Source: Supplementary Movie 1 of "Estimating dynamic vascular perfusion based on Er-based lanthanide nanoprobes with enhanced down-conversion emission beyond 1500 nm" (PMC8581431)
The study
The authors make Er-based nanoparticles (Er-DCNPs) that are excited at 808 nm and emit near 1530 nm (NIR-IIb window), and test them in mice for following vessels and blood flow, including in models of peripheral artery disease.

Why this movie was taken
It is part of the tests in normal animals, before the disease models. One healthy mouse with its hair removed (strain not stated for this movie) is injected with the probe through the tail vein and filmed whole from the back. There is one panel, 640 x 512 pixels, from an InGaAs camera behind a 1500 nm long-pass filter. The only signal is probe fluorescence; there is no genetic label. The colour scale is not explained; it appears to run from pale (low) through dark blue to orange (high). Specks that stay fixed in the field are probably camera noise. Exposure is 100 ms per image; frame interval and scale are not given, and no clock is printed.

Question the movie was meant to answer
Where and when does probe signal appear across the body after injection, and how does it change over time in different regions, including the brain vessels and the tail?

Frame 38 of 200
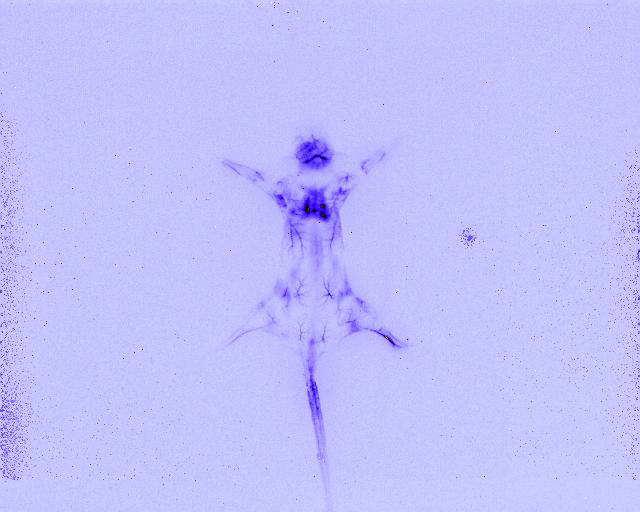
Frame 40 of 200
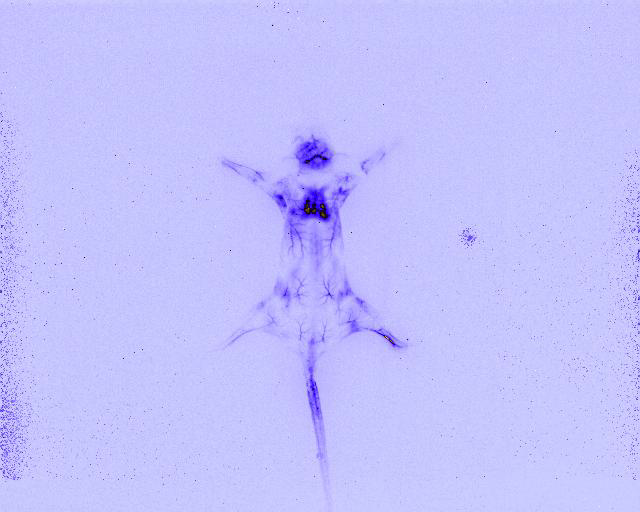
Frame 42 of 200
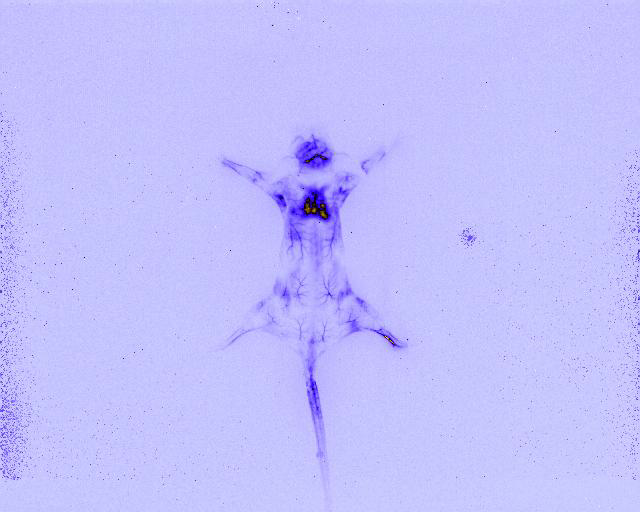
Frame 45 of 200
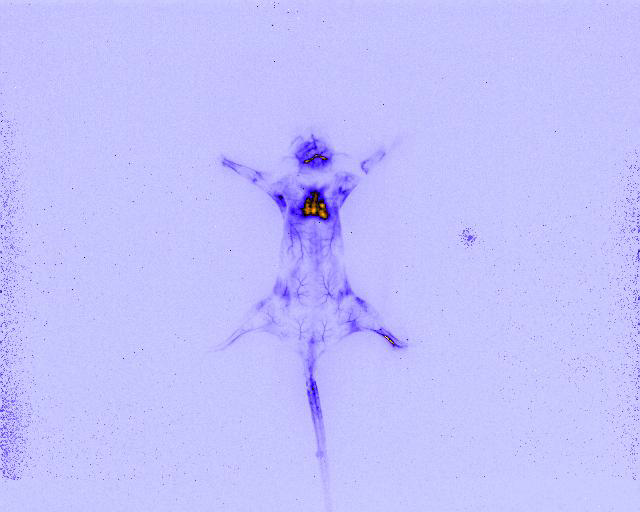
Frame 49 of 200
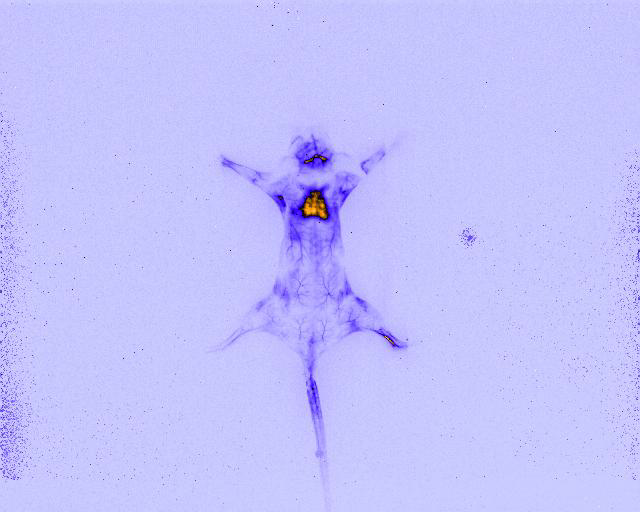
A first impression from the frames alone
A lobed bed between the shoulders is the strongest extensive tissue signal and stays strong after the first wave passes. Seen: two lobes and a midline channel fill to a three-pronged shape, close into a wedge by 49, peak at 50-53, then shrink to a smaller area that holds to 200. The background names brain and tail as regions of interest but not this bed. Known: interscapular brown fat is bilobed, very capillary-rich, superficial, and drained by the midline Sulzer's vein. Inference: the probe is reading blood volume, and perhaps perfusion, of brown fat, possibly recruited in a hairless and cooled animal. Many anaesthetics suppress brown fat thermogenesis, so high signal need not mean active fat. Stronger 808 nm illumination at the shoulders could also exaggerate it.

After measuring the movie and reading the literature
Brown fat between shoulders probably glows with blood
In one mouse, seconds after a glowing blood tracer was injected into the tail, a triangular patch between the shoulders became the brightest broad area of the back, probably because the brown fat there and its veins hold much blood.

Untested first: no tissue was cut out, the light beam was not mapped, the colour scale is not linear, and no warm or cold comparison exists. The source of the signal is therefore inferred, from one animal in one movie.

The patch itself is real. After tail-vein injection the lungs appear at frame 23, the brain at 27, and a bed between the shoulders at 28-30. Two lobes and a midline streak light up, merge into a wedge, and peak near frames 48-52. About half of the brightest area is then lost and the rest stays: 464 orange pixels at frame 50, about 245 from frame 110; elsewhere at most 66 in the sampled frames, and a simple colour count agrees. At the peak 444 of the 500 highest pixels lie there, and late 255 of 300. A hindlimb vessel and the head sinus reach the same colours, so it is the strongest broad area, not the only strong one. Thorax and head barely move.

The best explanation, at about 80%, is interscapular brown fat with its veins, seen as a shallow pool of blood. Filling after the lungs speaks against the heart. The triangular outline is typical of this fat in near-infrared images, which has a capillary mesh and a draining Sulzer's vein. In Fig S6A a triangle is bright at 1-2 h and faint at 4 h, which suggests tracer in blood.

Several results count against a stronger claim. Fig 3A1 shows two paler lobes with a dark midline that do not dominate, so 2 of 3 separate views agree. The right cranial lobe fills as late as the midline, so there is no clean sequence from lobes to vein. My head curves matched the published brain curve only roughly. Steep edges and a changing shape argue against a beam spot alone, but a smooth beam gradient could raise the contrast.

Fat activation, cold recruitment and perfusion rate are not shown; no temperature or anaesthesia was found in the passages read, and hair was removed by clipper and cream.

One detail is additional: caudal corners fall to 0.40-0.46 of peak while the midline core keeps 0.86, though other boxes give a smaller split (0.59 against 0.82). It may be first pass against lasting blood volume.

The authors display the wedge in Figs 4A, S6A, S11A and S12 without naming it. Near-infrared brown fat perfusion dates from 2003, as cited in PMC9699178, and nanotubes image its capillaries (PMC5357894). This is an unremarked case of known anatomy, of modest interest.

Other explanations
1. Large veins alone (about 10%): fits the lasting midline core; does not fit the two separate lobes at f34-46 nor the dark midline in Fig 3A1. Likely a part-contributor.
2. 808 nm beam hot spot as sole cause (about 4%): late signal drops from 587 to 142 within 10 rows caudally and from 503 to 166 within 4 columns on the left, and the shape changes under a fixed lamp. A smooth beam gradient that inflates the ratio is NOT excluded.
3. Shoulder, neck or paraspinal muscle (about 4%): sampled flank and thorax are 87-101 against 564; deep muscle at this exact site was not separable.
4. Heart or great vessels (about 2%): should fill before or with the lungs; the bed starts 5-7 frames later. The weak breathing correlation (0.34) neither proves nor refutes this.
Contributing, not exclusive: the colour scale exaggerates contrast, but the grey images show the wedge too. Probe uptake by fat in 20 s is not needed. No frame jump near the event.

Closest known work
Nearest in kind: PMC9699178 (opened, passages read), which credits Nakayama et al. 2003 with the first near-infrared measurement of brown fat perfusion (IR-786) and describes the triangular contour. Same: site, shape, optical perfusion idea. Differs: mitochondria-seeking dye; BF800/IR-786 followed for hours. The 2003 paper itself was not found or opened.
PMC5357894 (opened, passages read): nanotubes imaged beyond 1000 nm mark brown fat capillaries in nude mice, with histology. Same: long-wavelength nanoprobe, bright interscapular bed. Differs: taken up by capillary lining, imaged hours later.
PMC7064829 (opened, passages read): micro-CT of these vessels and Sulzer's vein; static.
PMC9968279 and PMC12637647: opened for brown-fat terms, no match.
Left as new: only an unremarked 0.1 s/frame first pass of a non-targeted lanthanide probe through this bed, in one animal.

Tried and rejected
Linear intensity recovery: no calibration. Check against the published brain curve (Fig 4B, by eye about 0.79 late/peak after baseline, peak 4.5 s): my head boxes gave 0.57-0.72 and peaks at f40-52, so ratios carry at least that error; this goes against any quantitative reading. Clean lobes-then-midline order: failed, right cranial lobe is late. Motion or splice as cause of shrinkage: rejected. Heart: rejected on timing. Movies 2 and 3 as repeats: wrong view.

